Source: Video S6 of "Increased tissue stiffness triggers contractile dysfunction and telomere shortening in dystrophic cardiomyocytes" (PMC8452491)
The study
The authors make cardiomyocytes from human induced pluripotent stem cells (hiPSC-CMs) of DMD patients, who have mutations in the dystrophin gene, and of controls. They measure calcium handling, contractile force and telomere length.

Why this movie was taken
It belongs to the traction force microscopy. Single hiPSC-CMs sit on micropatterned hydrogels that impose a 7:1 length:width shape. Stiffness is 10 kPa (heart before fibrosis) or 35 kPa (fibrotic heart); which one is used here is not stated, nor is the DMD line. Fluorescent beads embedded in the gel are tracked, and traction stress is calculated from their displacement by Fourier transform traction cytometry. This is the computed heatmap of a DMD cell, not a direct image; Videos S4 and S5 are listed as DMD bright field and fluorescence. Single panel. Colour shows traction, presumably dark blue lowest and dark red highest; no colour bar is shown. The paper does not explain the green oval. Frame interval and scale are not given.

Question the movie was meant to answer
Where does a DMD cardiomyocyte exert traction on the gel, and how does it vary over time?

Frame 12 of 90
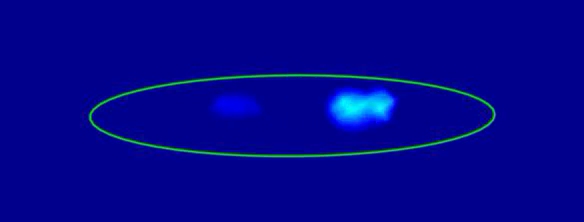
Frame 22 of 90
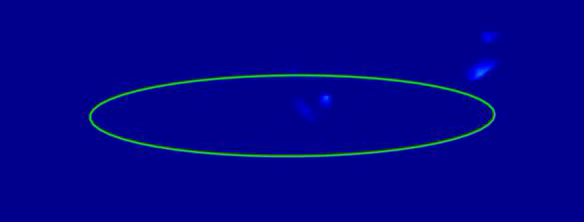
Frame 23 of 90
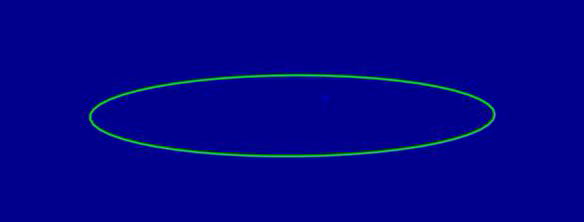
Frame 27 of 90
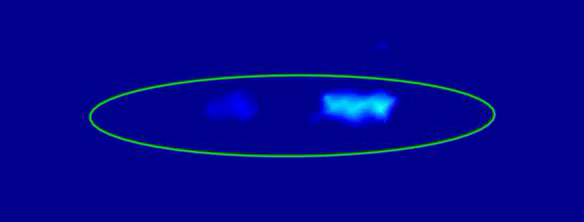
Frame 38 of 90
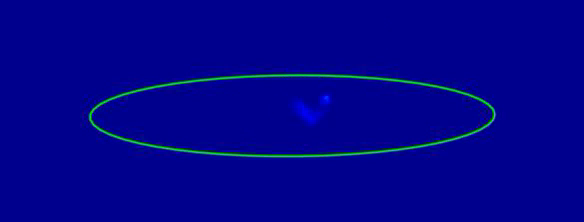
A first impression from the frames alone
Traction moves from the cell's end toward mid-cell within every beat. Seen: load starts in the outer zone (frames 12, 27, 87) and is concentrated in the inner zone a few frames later (16, 31, 90). At intermediate total load the map differs between rise and fall: compare frame 13 with 18, and 28 with 34. Uniform scaling of fixed force sites cannot produce this loop. Known: one well-coupled cell should activate almost at once, and patterned cardiomyocytes usually pull hardest near their ends. Inference: local calcium delay, regional sarcomere differences, or load passing between adhesions. The background describes no such migration.

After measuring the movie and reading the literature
Parts of one heart cell contract in turn
In the one Duchenne-patient heart muscle cell filmed, one end finishes its shortening early, and the middle is then stretched beyond its resting length while the other end is still shortened, so the pull on the gel moves from near one end toward the middle in every beat measured.

What cannot be tested comes first. There is one DMD cell and one control cell, no calcium or sarcomere image, and no stated frame interval. Cause and disease specificity are therefore open.

The observation itself is real. In the heatmap the outer zone reaches half its height about 1.5 frames before the inner zone and loses it about 3.6 frames earlier, in five of five complete beats. At nearly equal load the outer-to-inner ratio is 1.32 on the rise (frame 43) and 0.13 on the fall (frame 47), so one fixed pattern scaled up and down cannot explain it.

It is not made by the calculation. Raw beads in Video S5, probably the same recording, show the delay, and it survives four reconstructions. The link between S5 and S6 rests on layout and timing; beat amplitudes match only loosely (r=0.49, five beats).

Bright-field Video S4 shows what the cell does. The right and middle part is shortest at phase 5 and becomes longer than at rest by phases 7-9, while the left end is shortest at phase 7, in five of five beats. The overshoot appears in all six tracking settings, and sham windows in the background stay near zero. Two results narrow this picture: with the full-width band the overshoot lies mainly in mid-cell rather than at the right end, and the left end is already shortening at phase 5. So this is overlapping, out-of-step contraction, not one half strictly after the other.

Signed traction recomputed from S5 shows the load passing over: the left pull is opposed mostly by the outer zone early and mostly by the inner zone late. That the middle is stretched because it relaxes early is inferred. The fall being delayed more than the rise argues against a pure travelling delay and favours regional differences in duration or strength, but none of the reader's causes is excluded.

The control's traction stays at two end sites, nearly in step. Its interior shows a milder asynchrony, the right segment shortest before the left in five of six beats. That speaks against a DMD-specific effect.

The paper reports whole-cell force and velocity; Figure 3 has no spatial timing. The nearest work, PMC13574337, describes a largely random tug-of-war between single sarcomeres in patterned hiPSC cardiomyocytes. What is left as new is the fixed order on a larger scale, seen as moving traction, in one cell: a new case of a known kind. Its use is as a caution that whole-cell peak traction can hide internal work.

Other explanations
1. Display, tracking or reconstruction artefact (~4%). For: lossy colour map, clipped floor, uneven beads, poor-texture areas. Against: bright-field tracking is independent of beads and FTTC; overshoot in 6 of 6 settings, sham windows at most 0.15 px; four FTTC settings keep the delay; control ends nearly in step under the same methods.
2. Travelling activation or calcium wave from the right end as the main cause (~30%; compatible with the claim). For: monotonic delays along x in S4 and, from x280 to x225, in S5. Against: fall is delayed more than rise; left patch rises before the inner zone; the left end is shortening by phase 5. Untested: no calcium, no frame interval.
3. Slipping or sequentially loaded adhesions under a synchronously active cell (~10%). For: inner zone loads late. Against: mid-cell becomes longer than rest while the left end is at its shortest. Not excluded without adhesion imaging.
4. Rigid rocking or drift (~3%). Against: neighbouring segments change length with opposite sign; drift cancels in segment lengths.
5. Passive viscoelastic lag (~3%). Against: does not readily stretch one segment beyond rest.

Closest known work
Nearest, opened: PMC13574337 (passages). Same: hiPSC-CMs on micropatterned soft gels; sarcomeres in series lose synchrony, tug-of-war, some elongate beyond rest, often late in contraction, more on stiff gels; it also cites models in which weak sarcomeres are consistently stretched by strong neighbours. Differs: single-sarcomere scale, largely stochastic. Left as new: a fixed order on a multi-sarcomere scale in 5 of 5 beats, visible as a moving traction site, in one DMD cell.
PMC3984432 (opened passages): single hiPSC-CMs by sector; do not beat as uniformly as mature cells, some areas pushed outward. No traction, no DMD.
PMC5884520 (opened passages): traction of patterned single hiPSC-CMs; no zone timing found.
PMC11208611 (opened passages): traction pipeline; no asynchrony found.
PMC8933505 (opened passages): patterned DMD iPSC-CMs, motion heatmaps and whole-cell rates; no within-cell timing found.
PMC6209824 (abstract only): asynchronous calcium release gives non-homogeneous myofilament activation.
PMC9842683 (abstract only): calcium waves with asynchronous contractions in injured rat myocytes; different cause.

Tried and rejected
- Saturation, display: matched-load frames still differ.
- The reader's refuters: raw beads do not rise and fall in step; the shift survives 4 FTTC settings.
- Chance or tracking error in bright field: 6 of 6 settings positive, sham windows near zero.
- My first wording 'one half is stretched by the other half': narrowed; the stretch is mainly mid-cell in the full-width band and the left end starts early.
- Proof that S5 underlies S6: not obtained; r=0.49 over 5 beats.
- DMD specificity: not supported; milder form in S1, 5 of 6 beats.
- Controls are not perfectly in step: S2 bead zones differ by up to 0.43 frame in rise, S3 zones by 0.61 in fall, still well under 1.5 and 3.6.
- Speed in um/s: not given, no interval or scale.
- Dots at and outside the oval: not interpreted.

